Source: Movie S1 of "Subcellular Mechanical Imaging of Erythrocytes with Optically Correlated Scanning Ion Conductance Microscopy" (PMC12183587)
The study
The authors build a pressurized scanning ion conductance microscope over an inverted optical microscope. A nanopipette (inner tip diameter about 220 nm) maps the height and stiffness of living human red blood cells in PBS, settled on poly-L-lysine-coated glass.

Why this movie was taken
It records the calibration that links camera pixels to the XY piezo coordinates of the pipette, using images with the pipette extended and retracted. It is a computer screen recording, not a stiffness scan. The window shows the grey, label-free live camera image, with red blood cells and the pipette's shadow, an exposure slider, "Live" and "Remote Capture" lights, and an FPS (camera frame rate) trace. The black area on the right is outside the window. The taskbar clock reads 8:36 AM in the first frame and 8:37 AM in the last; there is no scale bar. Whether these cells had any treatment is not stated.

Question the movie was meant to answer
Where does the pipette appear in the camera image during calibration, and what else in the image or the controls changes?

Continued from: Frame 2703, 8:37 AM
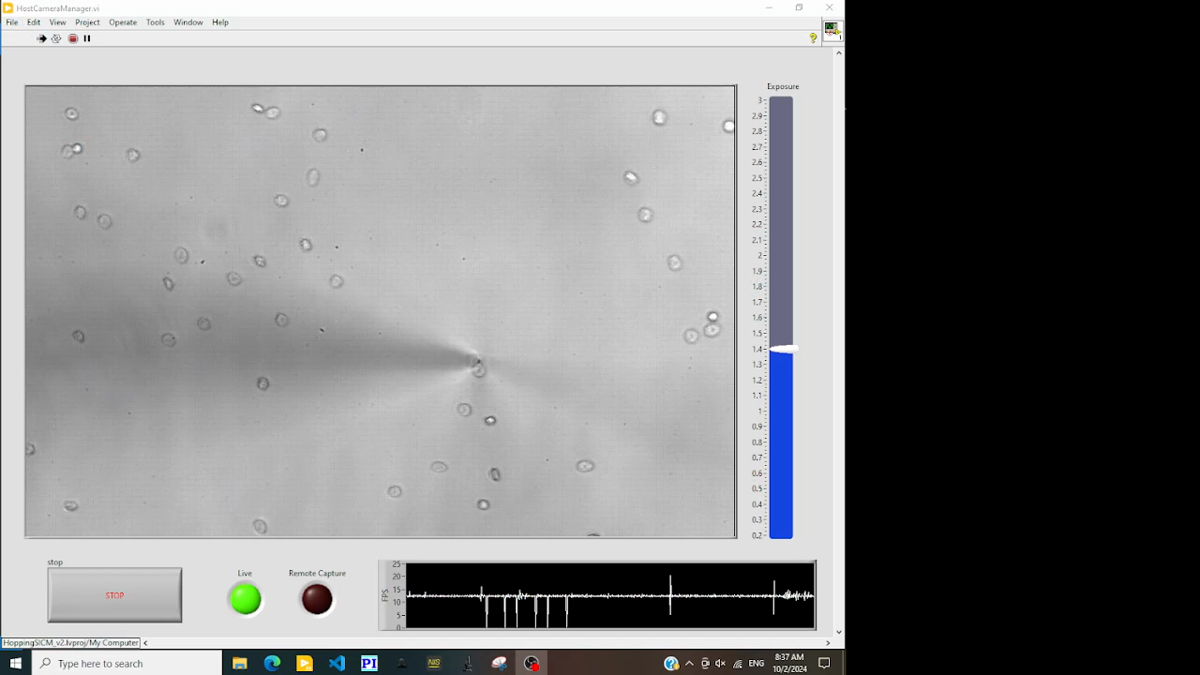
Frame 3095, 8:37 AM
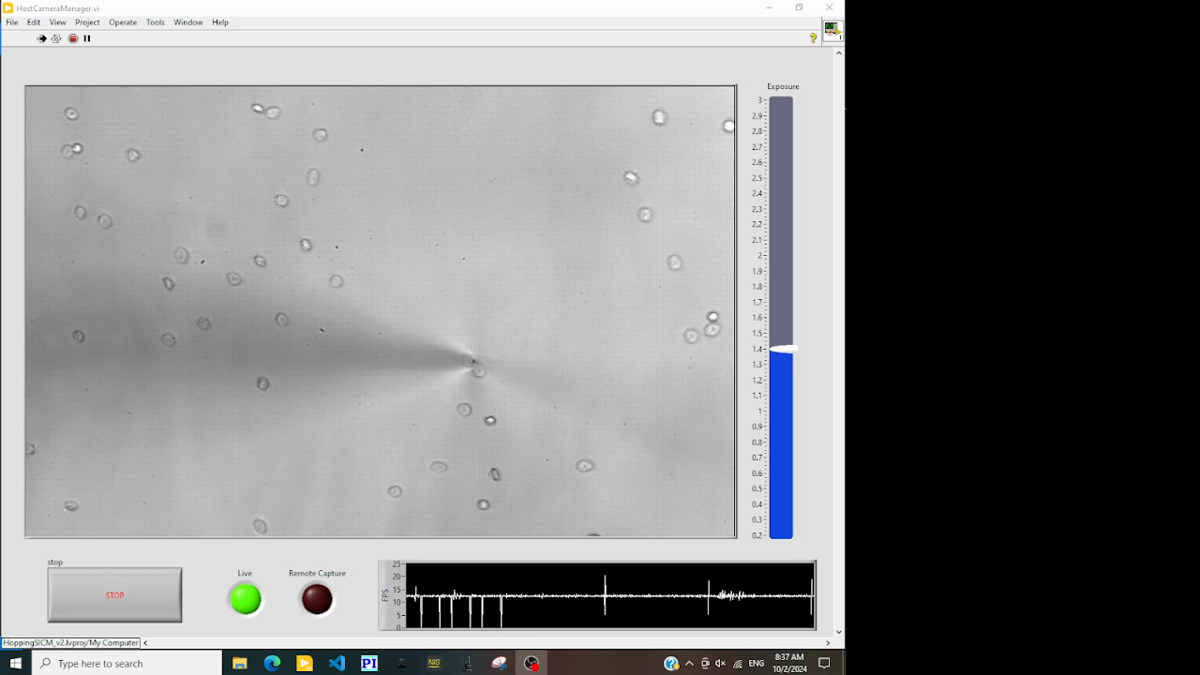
The chosen red cell stays attached while the pipette's hops carry it past the upper rim toward the shank side. Three more cycles are seen: the dark point fades as the tip lifts, the tip steps back, and the point returns. The landings advance by about a third of a cell width, 2.4 µm at a usual cell diameter, and the last one lies just outside the outline again, probably over glass. Neighbouring cells do not move, so the probe did.

The repeated cycles rule out a tip simply holding its place and fit one slow line of a hopping scan. Landing from glass, past the rim and back to glass would supply height references for the cell's edge. The newly uncovered rim shows no dent. Toward the tip the outline looks egg-shaped, and the pointed side follows the tip. It persists even while the tip is lifted, so it is probably altered lighting rather than a pulled membrane. Stiffness is still unknown.

In the distant cluster, the loose cell has almost stopped sliding and rests against its bright neighbour. A third brief FPS spike appears at the newest edge, again on the regular spacing; Live, Remote Capture and exposure are unchanged, with no seventh capture drop.

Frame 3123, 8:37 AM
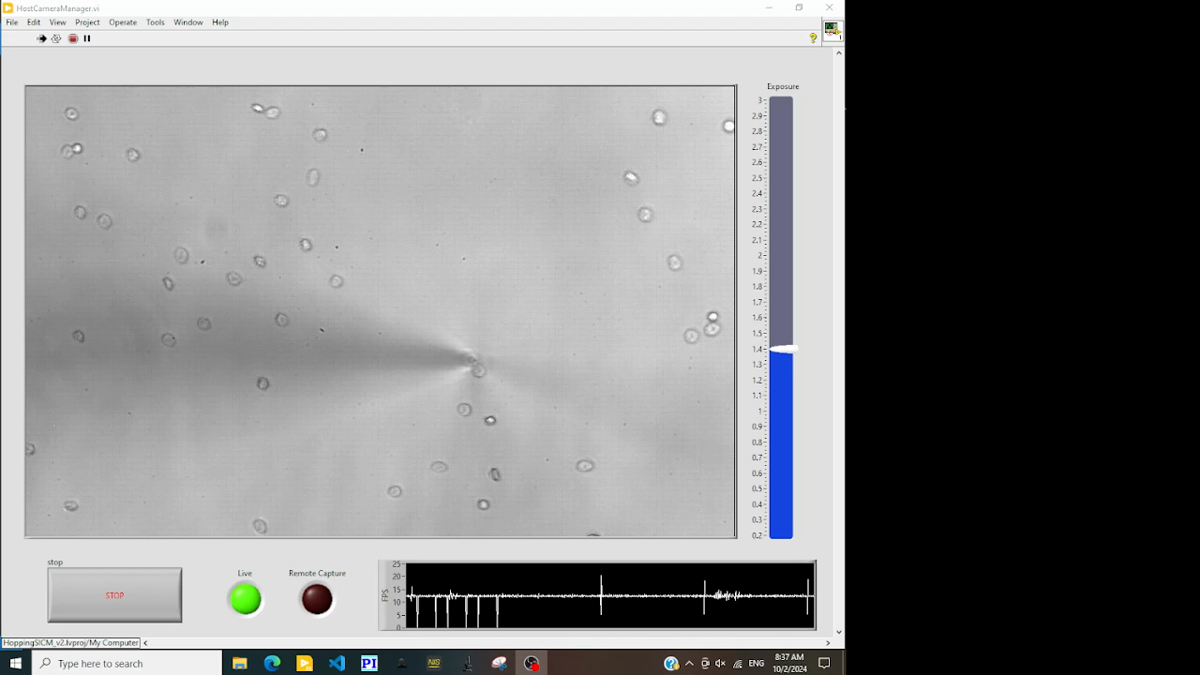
The chosen red cell stays attached with an unchanged far rim, while the pipette lifts from its latest landing just beyond the cell's shank-side edge. The tip's dark point is still distinct early in the interval, then weakens late into a fainter, ring-like spot. The cells keep their focus, so the tip rose rather than the sample shifting. This is the same change seen at every earlier hop, on the same rhythm, so it is most simply the next hop rather than the end of a scan line.

The ten steps completed so far cover about 8 µm at a usual cell diameter, roughly three quarters of the selected region's width, so more landings on this line would be expected. The chosen cell shows no visible response to the lift, and the loose cell in the distant cluster stays where it had come to rest. Nothing shows how the membrane responded to pressure or approach, so stiffness is still unknown.

The third FPS spike is followed by a level trace near 12–13, with no seventh capture drop, so this lift is not a calibration capture.

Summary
Living human red cells, mostly held on poly-L-lysine glass, act as landmarks for a moving pipette. From other work, their bilayer and spectrin-actin skeleton give the shape and stiffness that SICM later maps.

During 8:36, the pipette made paired captures at three sites: home, about four cell widths back along its shank, then about four widths crosswise. The tip was soft in the first image of each pair and sharp-pointed in the second, probably retracted then extended. It returned home, and a rectangle was drawn around its neighbouring cell. The tip moved to a corner of that region and was probably lowered. During 8:37 it hopped along the region's upper edge: lift, step back about 0.8 µm, land again. Ten steps were completed and an eleventh lift had begun. The line grazed the cell's rim without visible dent or detachment.

In the cluster farthest ahead of the tip, one red cell slid around a bright neighbour by about 0.7 cell width, while the others held.

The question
The movie answers this clearly for lateral position and partly for height. The tip appears at the apex of its shadow, at three calibration sites and then beside the chosen cell. Its dark point appears and disappears with each probable lowering and lift, but no height readout confirms extension.

Live and Remote Capture alternate six times, six downward FPS drops mark the captures, and exposure stays near 1.4. The picture is held still during each capture. A selection window opens and closes, and the desktop briefly hides the camera view. The brief FPS spikes recur at even spacing before calibration and during the scan, so they are probably periodic camera or software timing.

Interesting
1. One clustered red cell pivots through roughly 45–50° around its bright neighbour at constant distance, about 5 µm at a usual cell diameter. It moves gradually, looks more oval late on and almost stops near the end; every other cell measured clear of the tip's shadow stays within about 0.3 µm. Weak attachment to glass with adhesion to the neighbour, plus flow, could explain this; red cells do not crawl. I am confident of the movement, unsure of its cause. Track it with the pipette absent, under controlled flow, and on varied poly-L-lysine coatings.

2. The hops are evenly timed, no more than about four seconds each, far longer than needed just to step sideways. Each landing shows a fast approach, a slight back-off and a slow return. In hopping SICM the pipette approaches to a current set point and retracts before moving on. A review describes this pressurized instrument as mapping red cell height at a 0.5% current drop, then stiffness at 2% (PMC13087940). Whether the slow return is a stiffness approach is a guess. Synchronised current, height and pressure records would settle it.

3. The chosen cell's far rim stays put as the tip passes, while its near outline looks pointed toward the tip. The point persists when the tip is lifted, so altered lighting is more likely than a pulled membrane. I have moderate confidence. Imaging the same passage with a second contrast method, or over a fixed cell, would test it.

